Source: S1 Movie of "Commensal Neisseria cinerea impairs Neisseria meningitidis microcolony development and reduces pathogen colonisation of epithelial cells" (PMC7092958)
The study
The authors infect cultured human A549 airway epithelial cells with the commensal bacterium Neisseria cinerea, alone or together with the related pathogen Neisseria meningitidis, and use microscopy and bacterial counts to study how the bacteria interact with the cells and with each other.

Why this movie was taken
It is part of the basic description of N. cinerea alone, using wild-type strain 346T, which has type IV pili. Bacteria express the red fluorescent protein sfCherry (red); the A549 cells are unlabelled and seen in phase contrast (grey). It is a single merged panel. Bacteria were added at 50 per cell, left for 1.5 h, and unattached bacteria were washed off before widefield imaging at 37°C and 5% CO2. Frames are 10 min apart, for a stated 16 h (the file has 103 frames, slightly more than 16 h needs). No clock is printed, so the exact time of the first frame after infection is unsure. Scale bar 75 µm.

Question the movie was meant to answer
How do wild-type N. cinerea arrange themselves and behave on the epithelial cell surface over time?

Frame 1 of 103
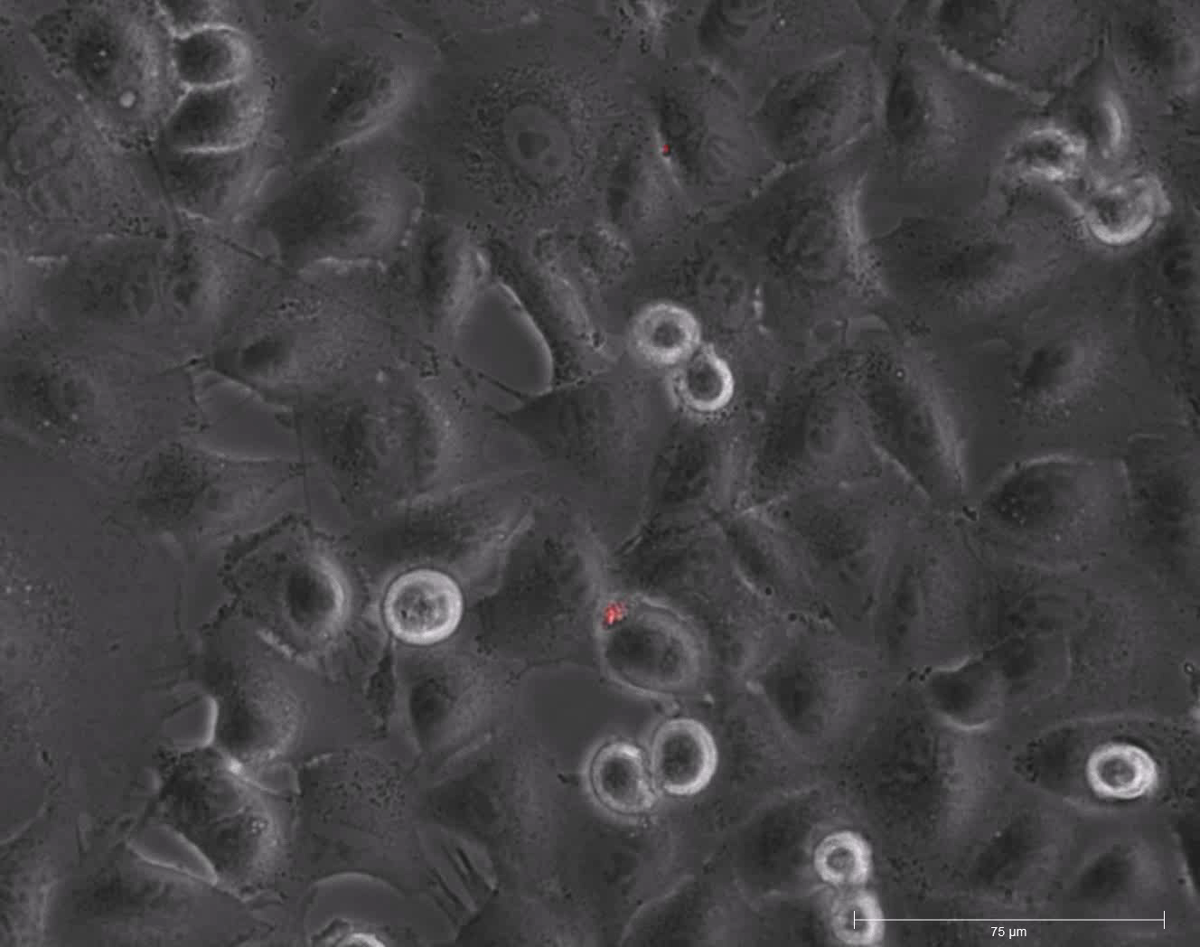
Wild-type *N. cinerea* has only a sparse foothold on this A549 layer. After the wash, sfCherry marks one compact cluster about 6 µm across at the margin of a single cell, plus one isolated spot about the size of a diplococcus or a small group. Since 50 bacteria were added per cell, most evidently either failed to attach or are too dim to register. Some of the fine dark specks on the cells could be weakly fluorescent bacteria, but granules or debris would look similar in phase contrast.

The host is a nearly confluent sheet of flat, lung-derived epithelial cells with a few bare gaps. Several cells are rounded and refractile, and some sit in touching pairs, probably cells in or just out of mitosis, so the layer still seems to be growing. Single round cells could instead be dying.

In Neisseria generally, type IV pili are retractile fibres that bind host surfaces and hold neighbouring bacteria together, and their retraction can drive twitching motility and pull cocci into microcolonies. The cluster fits that behaviour, but one frame cannot tell whether it assembled here, grew from a founder or landed as a clump. The movie will test how attached bacteria multiply, aggregate, move or disperse, and how the living epithelium fares beneath them.

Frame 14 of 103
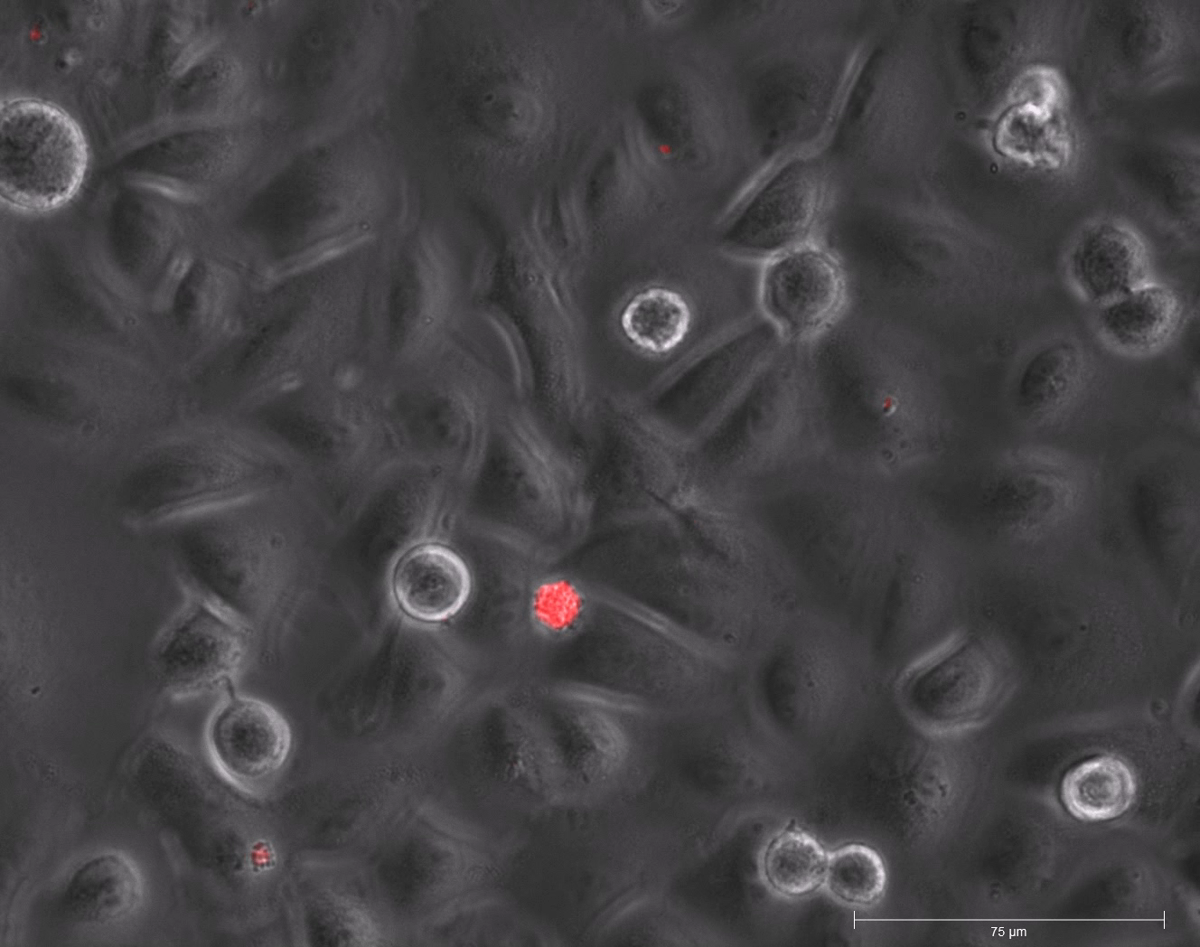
Over about 130 minutes the founding *N. cinerea* cluster has grown into a compact, near-spherical microcolony about 11 µm wide. Its visible area doubles in the first ten minutes, too fast for division, but the focus shifts then, so part of that jump is probably optical. Afterwards it enlarges steadily, as expected if the cocci divide while type IV pili probably hold the daughters together. Recruitment probably adds to this, since a small clump of dark, faintly sfCherry-positive bodies lies near the colony early on, then beside it, and soon can no longer be seen separately. The colony shifts roughly 9 µm relative to the surrounding cells while staying at the margin of its host cell, which is itself changing shape, so host movement may have carried it.

A smaller microcolony has formed elsewhere, with only some of its cocci clearly fluorescent, so sfCherry undercounts the bacteria. The focus change also prevents tracking of the original dark specks.

The epithelium is still proliferating: three rounded cells divide, one after showing a metaphase plate, and the pair nearest the colony flattens. The upper rounded pair instead becomes irregular and blebbed, which could mean injury or the surface blebbing of daughters that have not yet respread.

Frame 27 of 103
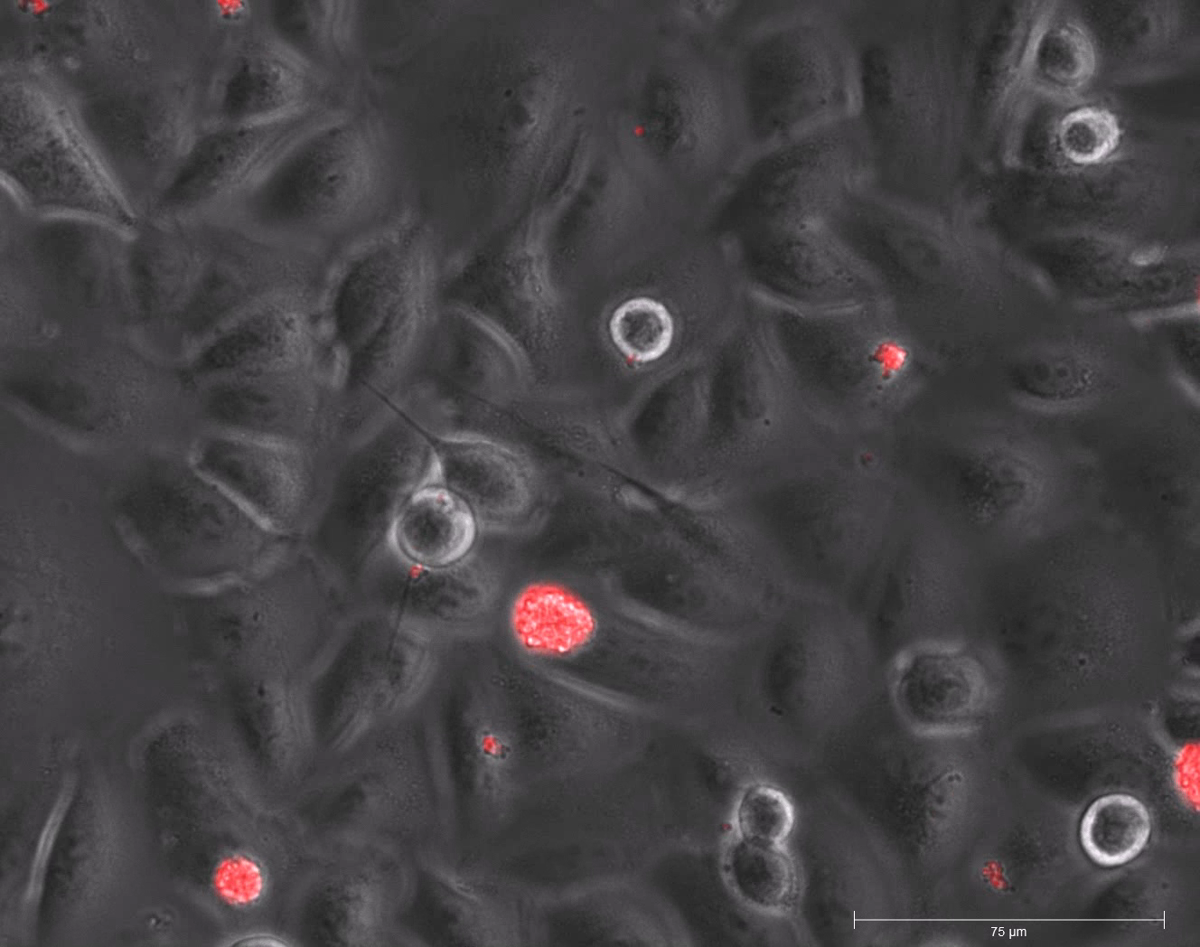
*N. cinerea* is now growing as several separate microcolonies, none visibly dispersing. The founding colony reaches about 20 by 17 µm over 130 minutes. If it stays roughly spherical, its volume has risen about fourfold, enough for two rounds of division without much recruitment. The second colony doubles in width to about 11 µm. A small clump beside it early on disappears from view, so it either merged or drifted off. Sparse, barely fluorescent groups on other cells become brighter clusters, probably through both growth and rising sfCherry signal.

Smaller groups stay mobile: one shifts around a persistently rounded cell while remaining near it. A large colony enters at the field's edge and then almost leaves, so colonies can be displaced, by host movement, piliated motility or flow.

The epithelium still divides: at least two more cells round up, split and flatten. The irregular, blebbed pair becomes smoother, and one of the two flattens while the other stays round, so blebbing there did not mean death.

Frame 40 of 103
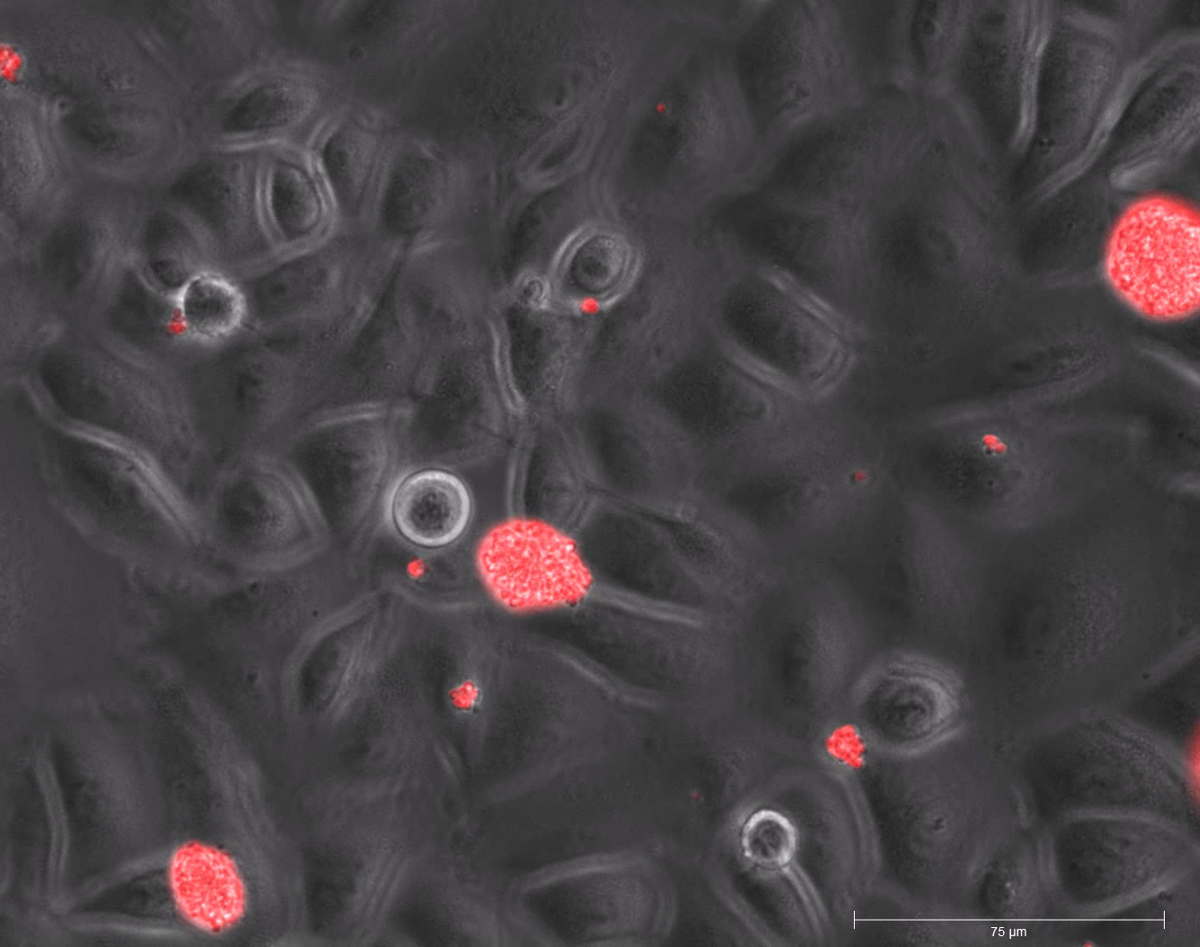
*N. cinerea* colonies are still gaining biomass, but no longer at matching rates. The founding microcolony reaches about 28 by 22 µm, roughly 2 to 2.5 times the volume if spheroidal, against about fourfold before. The second, now about 18 by 22 µm, gains roughly fourfold, but not evenly: its outline grows more than 1.5-fold in area within 20 minutes as dark cocci appear at its rim and a rounded cell presses against it. Capture probably contributed, although flattening against that cell could also widen it. Slower growth inside the larger founder is possible. The founder becomes teardrop-shaped, with dark cocci at its tip, suggesting a deformable mass tugged by host contact or taking in a small group.

Small groups turn over: one vanishes between time points and others appear abruptly elsewhere, so detachment and reattachment are likely, though identities cannot be followed. Large colonies also shift at the field's edge.

Host division continues beside bacteria. One cell splits with a small group staying at the daughters' margin, and another passes through metaphase and its daughters flatten. The persistently rounded cell carrying a cluster begins to spread, and so does the last of the earlier blebbed pair, so both were alive.

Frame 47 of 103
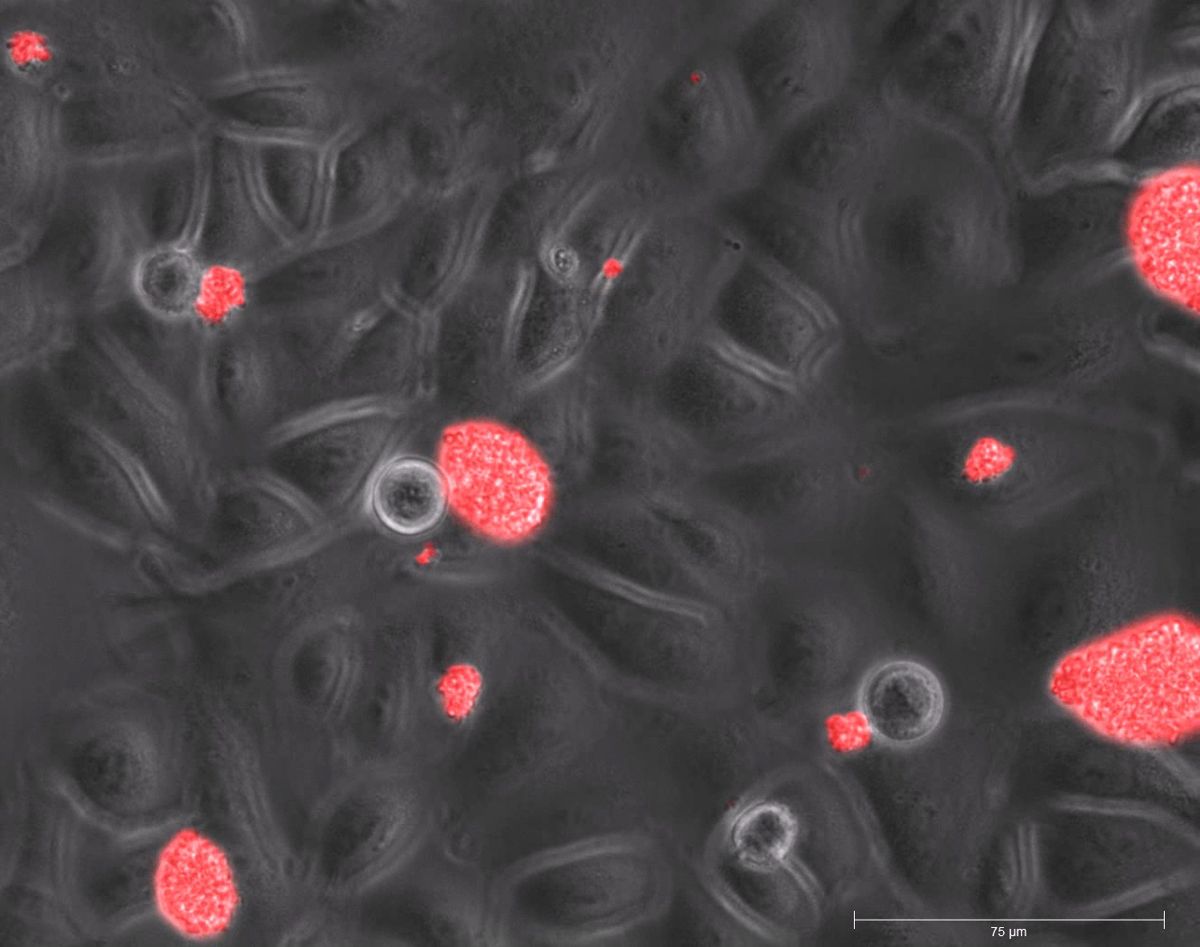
*N. cinerea* microcolonies now enlarge by joining as well as by growth. A compact colony about 10 µm wide appears within ten minutes near the blebbed, rounded cell that carries a small cluster. Both are still separate at the penultimate time point, but ten minutes later one larger mass sits against that cell, so they probably fused. Another cluster roughly doubles in width within 20 to 30 minutes, far too fast for division alone, so it probably captured other bacteria.

The founder, now about 32 by 25 µm, travels roughly 20 µm until it presses against a smooth rounded cell, and its outline reshapes on the way. Type IV pilus retraction could supply such traction and draw colonies together, but host movement could also carry them. A large, tapered colony also moves in from the field's edge.

The epithelium stays active: one cell rounds up, perhaps entering mitosis, while its cluster remains at its margin. The persistently rounded cell finishes flattening, with its cluster still attached. The smooth cell touching the founder does not divide; it has been round since the first frame, so its rounding came hours before this contact.

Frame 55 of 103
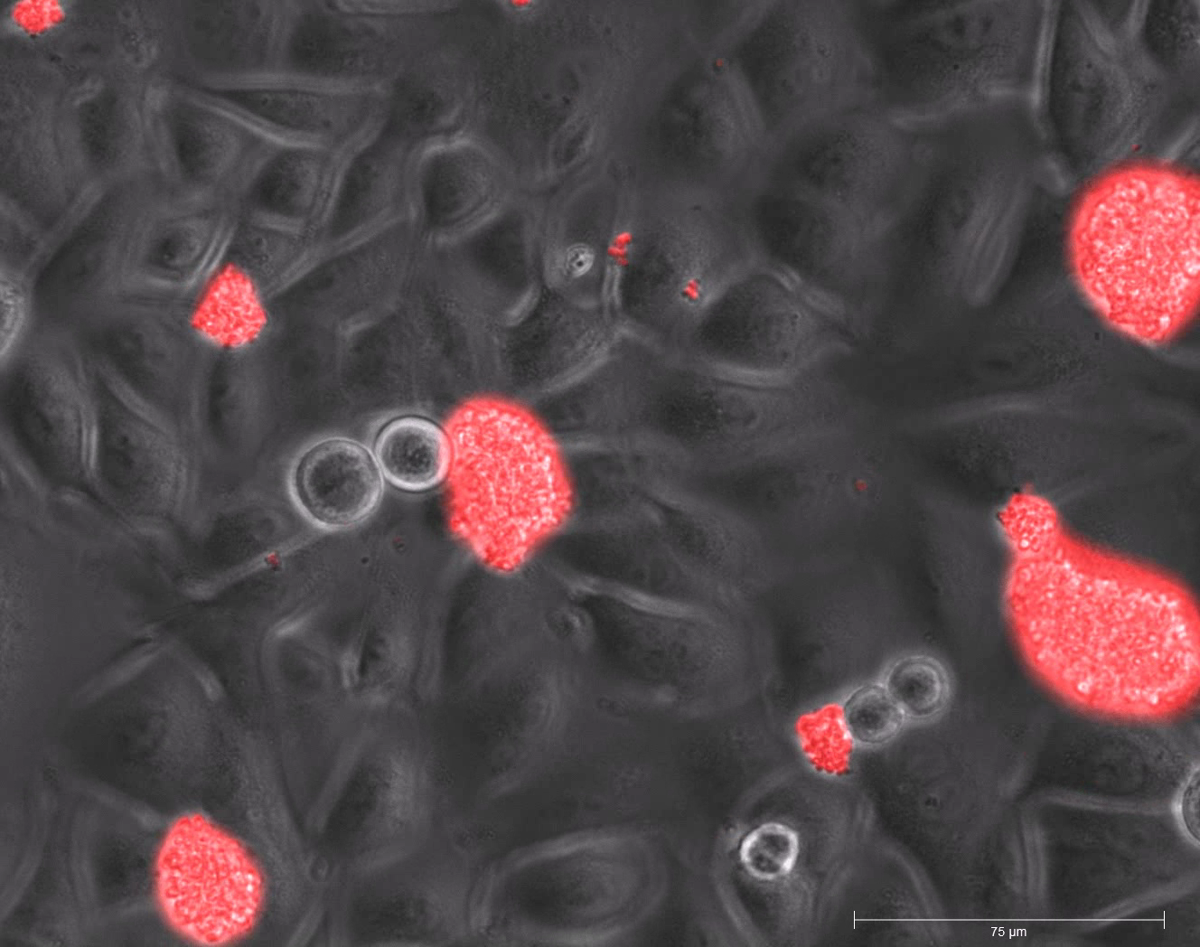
Coalescence is now adding biomass to *N. cinerea* colonies in large steps. Within about 20 minutes of the previous frame, the cluster below the founder disappears as the founder gains a bulge on that side, so it was probably absorbed. The bulge broadens into a blunt point, leaving the founder about 42 by 31 µm. The cluster that enlarged suddenly earlier does so again within ten minutes, then rounds up. In the final ten minutes the large neighbouring colony closes a gap of roughly 20 µm and joins it through a neck. Contact followed by rounding suggests cohesive masses that behave like viscous droplets. In gonococci, microcolonies crawl together and their cells rearrange into one dense sphere, and without pilus retraction such microcolonies do not form (PMC5142622), though here host movement or flow could have closed the gap.

The rounded host cell carrying a cluster was indeed mitotic: it elongates with separating chromosomes, then splits, the cluster still touching one daughter. The blebbed cell beside the earlier merger flattens; it is a daughter of a previous division, so its blebs went with respreading rather than death. Beside the founder, another cell rounds up, probably for mitosis, while the persistently round one still has not divided.

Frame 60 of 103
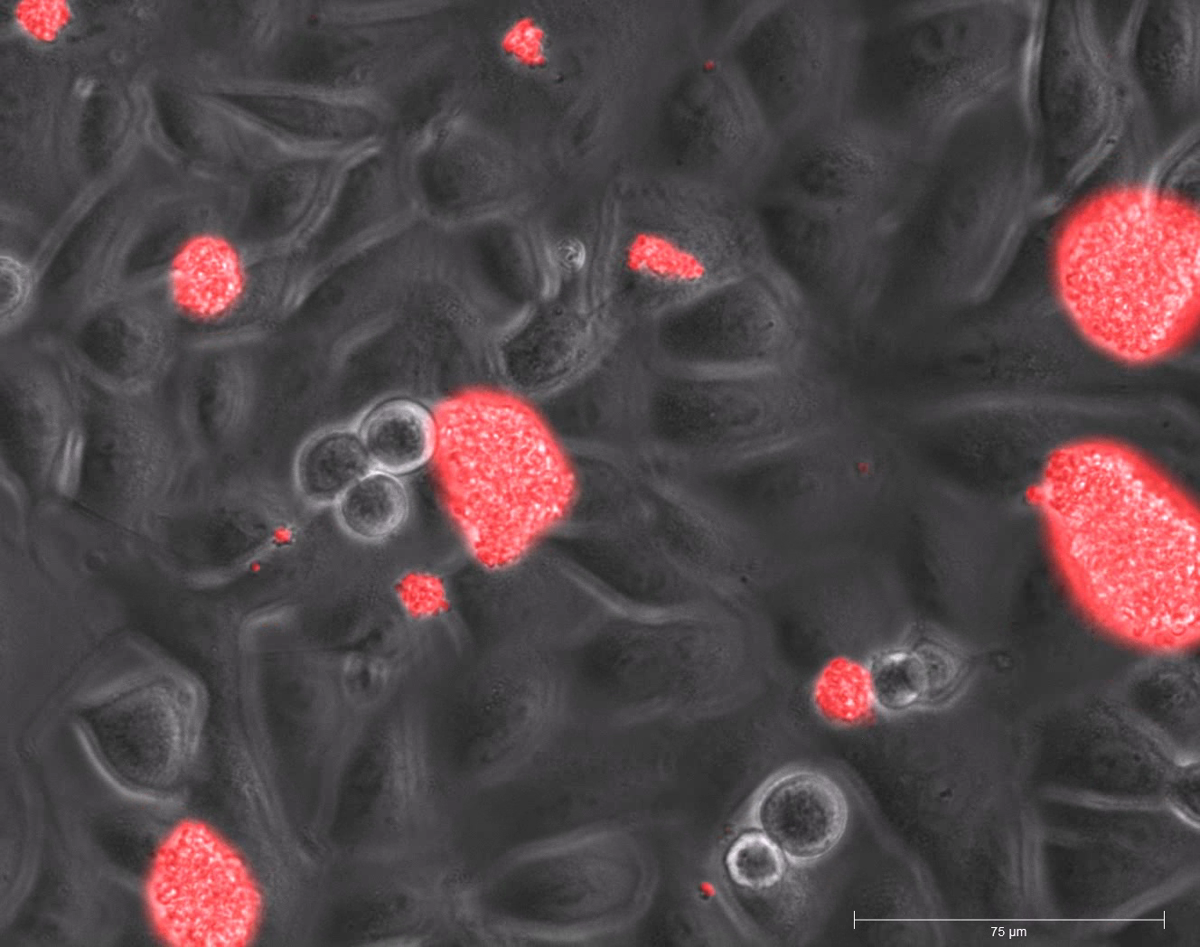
*N. cinerea* aggregates are merging and then relaxing into compact shapes, which supports the droplet-like reading. The neck between the two fused colonies disappears within ten minutes, leaving a smooth ovoid that drifts toward the field's edge with a small group at its tip. On one cell, two small groups about 20 µm apart brighten, approach and join by 40 minutes; their union is still an 18 µm strip, so rounding lags behind contact. An angular colony becomes nearly spherical without contacting another, as expected if type IV pili keep cocci bound but able to rearrange. The founder enlarges only slightly. A roughly 12 µm cluster appears below it within ten minutes, so it was probably carried or crawled there rather than grown in place.

The rounded host cell near the founder splits within 20 minutes, confirming mitosis, while its smooth neighbour remains undivided. One daughter of the earlier division begins spreading as the bacterial cluster stays against its sister. Another cell rounds up, probably for mitosis.

